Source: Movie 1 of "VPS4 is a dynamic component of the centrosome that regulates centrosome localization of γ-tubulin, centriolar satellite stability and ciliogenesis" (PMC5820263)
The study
The authors express VPS4, or a mutant that cannot hydrolyse ATP (VPS4 EQ), in cultured mouse NIH3T3 cells, mostly non-dividing, and test whether VPS4 activity matters for the centrosome and the processes that depend on it.

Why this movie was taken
It is one of a pair comparing microtubule growth in cells expressing EB1-GFP with either mCherry alone (control) or mCherry-VPS4 EQ. This file is taken to be the mCherry control; the caption does not say so. Live cells were imaged about 24 h after transfection on a spinning-disk confocal microscope. Single panel, green only: EB1-GFP, which binds the plus ends of microtubules; the mCherry channel is not shown. One frame per second for about 1.5 min, with a printed clock. Scale bar 10 µm. The authors applied a Laplacian filter to EB1 fluorescence and show time composites in the figure; whether signal is accumulated over time in this file is not stated.

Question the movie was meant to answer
Where in the cell does EB1-GFP signal appear over time, and in what directions, if any, do microtubules grow?

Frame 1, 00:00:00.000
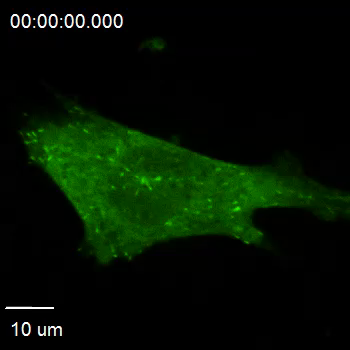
This fibroblast organises its microtubules with their minus ends largely anchored or nucleated at the centrosome and their plus ends exploring the cytoplasm. EB1 recognises the GTP-tubulin-like lattice just behind a growing plus end and leaves as that lattice matures, so EB1-GFP marks growing ends as short comets, while shrinking or paused microtubules mostly go unmarked. In mammalian cells plus ends typically grow at roughly 0.1–0.4 µm per second (0.17 in myoblasts, PMC1971230; 0.32 in U2OS cells, PMC4074188), so one frame per second should allow them to be followed. The experiment asks whether this growth starts from a focus and spreads outward, the baseline against which ATPase-dead VPS4 would be judged.

At this moment the cell is spread and non-mitotic, with several protrusions. Its brightest central EB1 cluster, with short arms pointing several ways, lies between two dimmer areas that are probably parts of one lobed or overlain nucleus. The cluster is probably the centrosome, sitting in a cleft of the nucleus or just above or below it, though no centrosomal marker confirms this. Separate comets are scattered through the cytoplasm and crowd into the tips of the protrusions, so plus ends are probably already growing throughout an established array. Much EB1-GFP is also diffuse, the expected soluble pool that exchanges with the tips. A single frame cannot show direction: peripheral comets could belong to long centrosomal microtubules or to ones nucleated elsewhere, such as at the Golgi.

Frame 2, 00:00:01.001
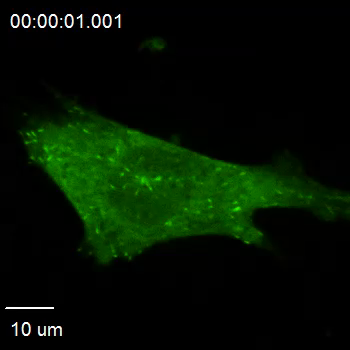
Growing ends barely advance in this first second: nearly all EB1 comets, including those crowded in the protrusion tips, keep their places, and the presumed centrosomal cluster keeps its arms. At 0.1–0.4 µm per second a plus end would add less than about half a micrometre, under one comet length, so this neither shows that growth has paused nor reveals its direction.

The clearest difference lies close to the cluster, beside the probable nucleus, where two compact EB1 spots have become short streaks, one of them slightly curved. This would fit plus ends polymerising there and fresh EB1 binding the new lattice while the older sites have not yet matured. With one interval, however, focus changes, flicker or retained signal from the previous frame could also lengthen a spot. Whether these ends move away from the cluster, as centrosomal nucleation predicts, needs consistent displacement over several more seconds.

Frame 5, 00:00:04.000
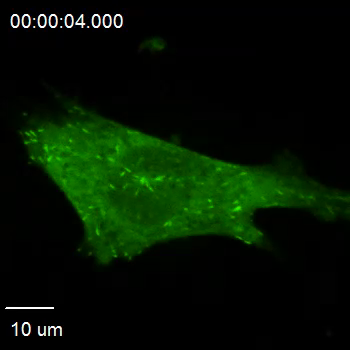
Microtubules are probably polymerising both beside the presumed centrosome and far out in the cytoplasm. Over three seconds, EB1 streaks around the central cluster lengthen gradually, and the arm on the side facing the long protrusion extends away from the cluster, as expected for plus ends leaving a centrosome. In the lower protrusion, a comet also stretches about half a micrometre toward the cell edge, within the usual range for plus-end growth. A new EB1 spot appears and persists in the broad lobe far from the cluster, which could be a rescued microtubule, non-centrosomal nucleation or a tip entering focus.

The rear ends of these streaks have not dimmed or moved forward, and almost no earlier spot has disappeared. EB1 normally leaves the lattice within seconds as it matures, so signal may be accumulating in this file; if so, the streaks record growth paths, and the persistence noted earlier does not mean that plus ends stayed put.

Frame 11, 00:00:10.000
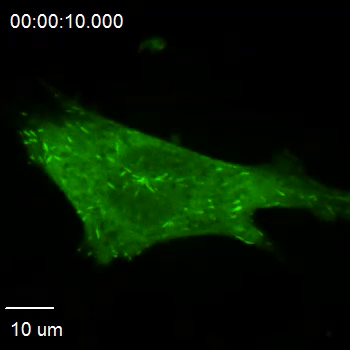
Microtubules probably keep polymerising outward from the presumed centrosome. Over six seconds the arm facing the long protrusion lengthens and splays into a fork, and another arm extends over the dim area, their outer ends advancing by roughly half to one micrometre. That is about 0.1 µm per second, at the slow end of normal plus-end growth. Because several arms extend while their bases stay joined to the cluster, centrosomal nucleation or anchoring is better supported than before.

Far from the centre, a spot in the broad lobe becomes a short streak whose leading end moves toward the cell edge, and others lengthen beside it, so growth continues there too, though where these microtubules began remains unseen.

Earlier EB1 signal still does not clear, and the diffuse cytoplasm does not dim either: almost every part of the cell only holds or gains brightness. Living EB1-GFP would flicker both ways, so the file evidently keeps each place's brightest value. The streaks are therefore growth paths, and only their advancing ends show where plus ends are now.

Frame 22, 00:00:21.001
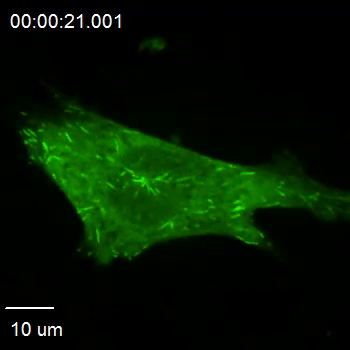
Microtubules keep growing around the presumed centrosome, which now organises a fuller aster. The lower arm extends by roughly a micrometre and gains side branches, averaging about 0.1 µm per second. On the side facing the broad lobe, a separate EB1 streak becomes joined to the cluster by about 16 seconds. The filled gap alone gives no direction, but the arm just beside it advances about 1 µm away from the core by then, so plus ends do leave the centrosome on this side.

Growth at the periphery is uneven. Beside the concave edge, parallel EB1 streaks lengthen toward that edge; the middle one adds nearly 1 µm around 13–17 seconds, an ordinary speed for one plus end. Near the cell margin on the broad-lobe side, separate EB1 marks fill progressively into a streak about 3 µm long, with the leading end moving toward the margin at about 0.14 µm per second. Many other streaks barely lengthen, and may mark ends that paused, shrank or left focus.

Earlier EB1 signal has not cleared after 21 seconds, far beyond normal comet lifetime, because the file retains it. Streak number therefore cannot be read as simultaneous growing ends.

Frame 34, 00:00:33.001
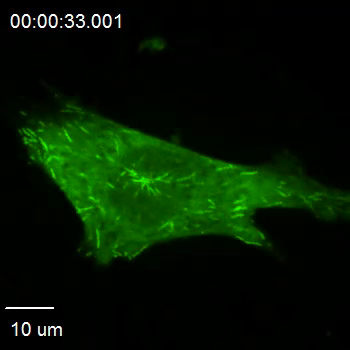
Microtubule growth continues on both sides of the cell at about 0.1 µm per second, the slow end of ordinary comet movement. Around the presumed centrosome, EB1 signal fills in the core and thickens short arms, while most arm tips advance little. In line with the arm facing the long protrusion, a separate streak extends outward by about 1.5 µm, its leading end moving steadily away from the aster, as a plus end growing from the centre would.

Near the cell margins, several streaks in the broad lobe lengthen toward its tip, one by more than a micrometre, and another advances along the margin leading to it. Along the upper edge, spots merge into a line as a leading end moves toward the long protrusion at roughly 0.2 µm per second. Inside the opposite edge, a new short streak strengthens from about 27 seconds, so new growth still reaches the periphery; its origin remains hidden.

These ends move in several directions across the cell, but nearly all of them away from the aster, which a drift of the whole cell would not produce. At this pace 12 seconds should add about 1 µm of path, and many streaks add that or less.

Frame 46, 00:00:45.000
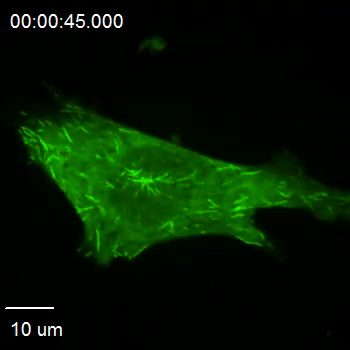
Microtubules keep growing from or through the presumed centrosomal aster. The arm facing the long protrusion now nearly meets the separate streak beyond it, making an almost continuous, gently curved track several micrometres long. The outer segment was present first, but the gap is closed from the aster side: an arm's outer end advances by about 1 µm, at just under 0.1 µm per second. A second plus end is therefore probably following a similar path behind an earlier one, perhaps along an existing microtubule. On the side facing the broad lobe, new short branches thicken the aster.

Peripheral growth also follows the cell's long axis and margins. Past the concave edge, at the base of the long protrusion, EB1 marks join into a streak roughly 5 µm long, and its segments extend toward the protrusion tip. Along the upper edge, one end advances about 2 µm toward the long protrusion, at about 0.16 µm per second, while another extends slightly toward the broad lobe late in the interval. Both directions lead away from the aster. Cell shape or existing microtubules may guide these ends, but their origins remain unseen.

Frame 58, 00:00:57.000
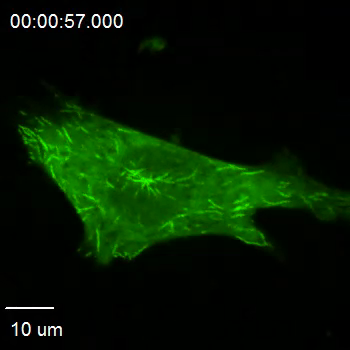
Microtubules keep growing outward at both ends of the cell, while the presumed centrosomal aster gains only short additions, mainly on its broad-lobe side. New plus ends leaving the centrosome along routes already marked would add little visible signal, because the file retains it. In the broad lobe, several streaks lengthen toward the tip by about a micrometre.

Above the concave margin, EB1 streaks make a nearly continuous arc approaching 10 µm, built by ends going opposite ways. Its outer part had lengthened slowly toward the long protrusion. From about 46 seconds a new streak appears on its inner side, and its leading end moves about 1 µm back toward the broad-lobe side, at roughly 0.13 µm per second. This end does not grow away from the aster, so it belongs to a microtubule that had turned or was nucleated elsewhere; its abrupt start could also be an end entering focus. Near the opposite edge, two streaks lengthen toward the long protrusion by about 1 µm each, or 0.1 µm per second.

In the lower protrusion, EB1 signal fills in along both margins and converges at the tip, so microtubules probably grow along its edges and reach its end.

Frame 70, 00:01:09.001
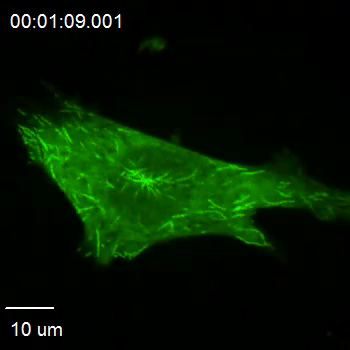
Microtubules keep extending at both ends of the cell, while the presumed centrosomal aster changes little: its core fills in slightly on the broad-lobe side, but no long arm clearly advances. The outer end of the arc above the concave margin now bends toward the lower protrusion, adding roughly 1.5 µm, mostly by about 65 seconds, at about 0.15 µm per second. Its steady advance fits a single plus end, and its curve suggests that the microtubule was deflected or followed another filament. The arc's inner end meanwhile keeps growing the other way, by about another micrometre, so the same route carries microtubules of opposite direction.

At the base of the long protrusion, an EB1 streak extends outward by about 1 µm. Streaks near the tip of the broad lobe lengthen toward the edge by slightly less, and a long streak in the corner below the lobe adds about a micrometre toward the margin. Growth therefore reaches opposite ends of the cell with outward-facing plus ends, without revealing where these microtubules began. Because the file retains older signal, the quiet aster does not show that centrosomal nucleation has stopped.

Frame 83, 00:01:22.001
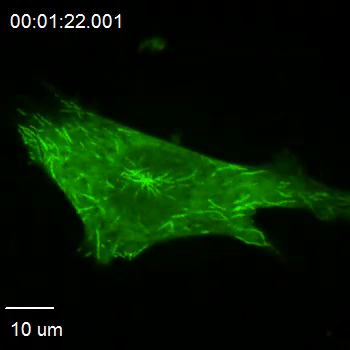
Microtubules keep growing outward in both arms of the cell, while the presumed centrosomal aster adds only short branches to its core. At the base of the long protrusion, EB1 streaks become one nearly continuous track of about 12 µm, running past the corner of the concave margin into the protrusion. Both ends of this track were already marked, but the gap closes progressively from its inner side, at about 0.1 µm per second. A plus end is therefore growing toward the protrusion along a route used before, perhaps guided by older microtubules.

Beyond the tip of the lower protrusion, faint EB1 signal now reaches 1–2 µm into its thin extension, consistent with outward growth. On the side facing the broad lobe, a new EB1 mark appears at about 75–80 seconds between the aster and a pair of marginal streaks and moves nearly 2 µm toward the margin until it meets their inner end. It travels away from the centre, although no comet links it to the aster. Near the lobe tip, another end advances more than 2 µm toward the edge in under ten seconds, about 0.26 µm per second, the fastest clear run so far.

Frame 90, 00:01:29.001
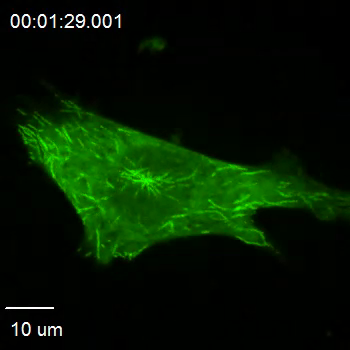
Microtubules still grow mainly away from the presumed centrosome, though little path is added in these seven seconds. Between the aster and the arc above the concave margin, an EB1 streak lengthens outward by roughly 1 µm, about 0.15 µm per second, as expected for a plus end leaving the centre. One short arm of the aster also advances about as far toward the long protrusion. Two streaks at the base of that protrusion extend about half a micrometre toward its tip. In the broad lobe, a new EB1 spot appears near the upper edge by about 86 seconds and persists; its origin is unseen. Near the opposite margin, a streak gains faint signal at its inner end, which could be inward growth.

The aster's overall shape holds, and early signal has not cleared after nearly 90 seconds, so the whole record is a set of accumulated growth paths. Over the full movie, about six in seven of the measurable advances more than 8 µm from the aster point away from it, and only one points clearly toward it. This strongly supports a radial array centred on the focus, but does not show that peripheral microtubules began there or measure nucleation rate.

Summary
In a spread, non-mitotic fibroblast, microtubule minus ends are typically anchored at the centrosome while plus ends grow through the cytoplasm. EB1 binds the fresh GTP-like lattice at growing ends and normally leaves within seconds. Here, EB1-GFP already marked a central cluster and many peripheral sites at 0 s. By 10 s the cluster extended arms over and beside the probable nucleus, and by 33 s it was a fuller aster; after about 45 s it mainly gained short branches. Peripheral growth continued throughout, toward the broad lobe, along margins and into protrusions. An arc above the concave margin was nearly continuous by 57 s, built by ends growing in opposite directions, and its outer end had bent toward the lower protrusion by 69 s. A track into the long protrusion became nearly continuous by 82 s as its gap filled outward. Most advances ran at about 0.1 µm per second, the fastest clear one at about 0.26. Signal almost never fell anywhere, even in the diffuse cytoplasm, so the file keeps each place's brightest value and the streaks are accumulated growth paths. The quiet aster therefore does not show that nucleation stopped, because later ends could have retraced marked routes.

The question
Largely yes for place and direction. EB1-GFP appears at one central focus with radiating arms, in streaks through the cytoplasm, along margins and in protrusions. Because signal is retained, the advancing end of each path gives its direction. Of 89 measurable advances more than 8 µm from the focus, 76 pointed outward (within 60° of directly away), one clearly inward and the rest roughly sideways. Near the focus, arms lengthened while their bases stayed joined to it. This is a radial array of outward-facing plus ends, as in interphase U2OS cells, where EB1 paths emerge mostly from one perinuclear site (PMC4074188). The clearest exception is the inner part of the arc, which grew back toward the broad-lobe side (46–69 s). No centrosomal marker is shown, peripheral origins are unseen, and retained signal hides ends that retrace old paths. One cell without its VPS4 EQ counterpart cannot show an effect of VPS4.

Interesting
1. Tracks roughly 10 µm long (45–82 s) are built from several ends on one route, sometimes growing in opposite directions. Older microtubules or actin may guide them. Moderately sure of shared routes, unsure of the guide. Image EB1 with labelled tubulin and actin, and perturb each.

2. The aster's arms stay a few micrometres long, and most peripheral streaks never visibly connect to it, yet nearly all grow away from it. They could be the far ends of long centrosomal microtubules whose older lattice is unmarked, or be nucleated near the centre, for example at the Golgi. Moderately sure of outward polarity, low confidence on origin. Use volumetric imaging with centrosome and Golgi markers, then follow regrowth after nocodazole washout.

3. Growth looks slow but can be sustained: a streak in the corner below the broad lobe lengthens by about 5 µm over 70 s, and the median advance is 0.10 µm per second, against 0.17 in myoblasts (PMC1971230) and 0.32 in U2OS cells (PMC4074188). Temperature, EB1-GFP level, pauses, or new ends too dim to exceed retained signal could contribute. Moderately sure of the slow advance, unsure of the cause. Track comets in unprocessed frames, at controlled temperature, in low-expressing or endogenously tagged cells.

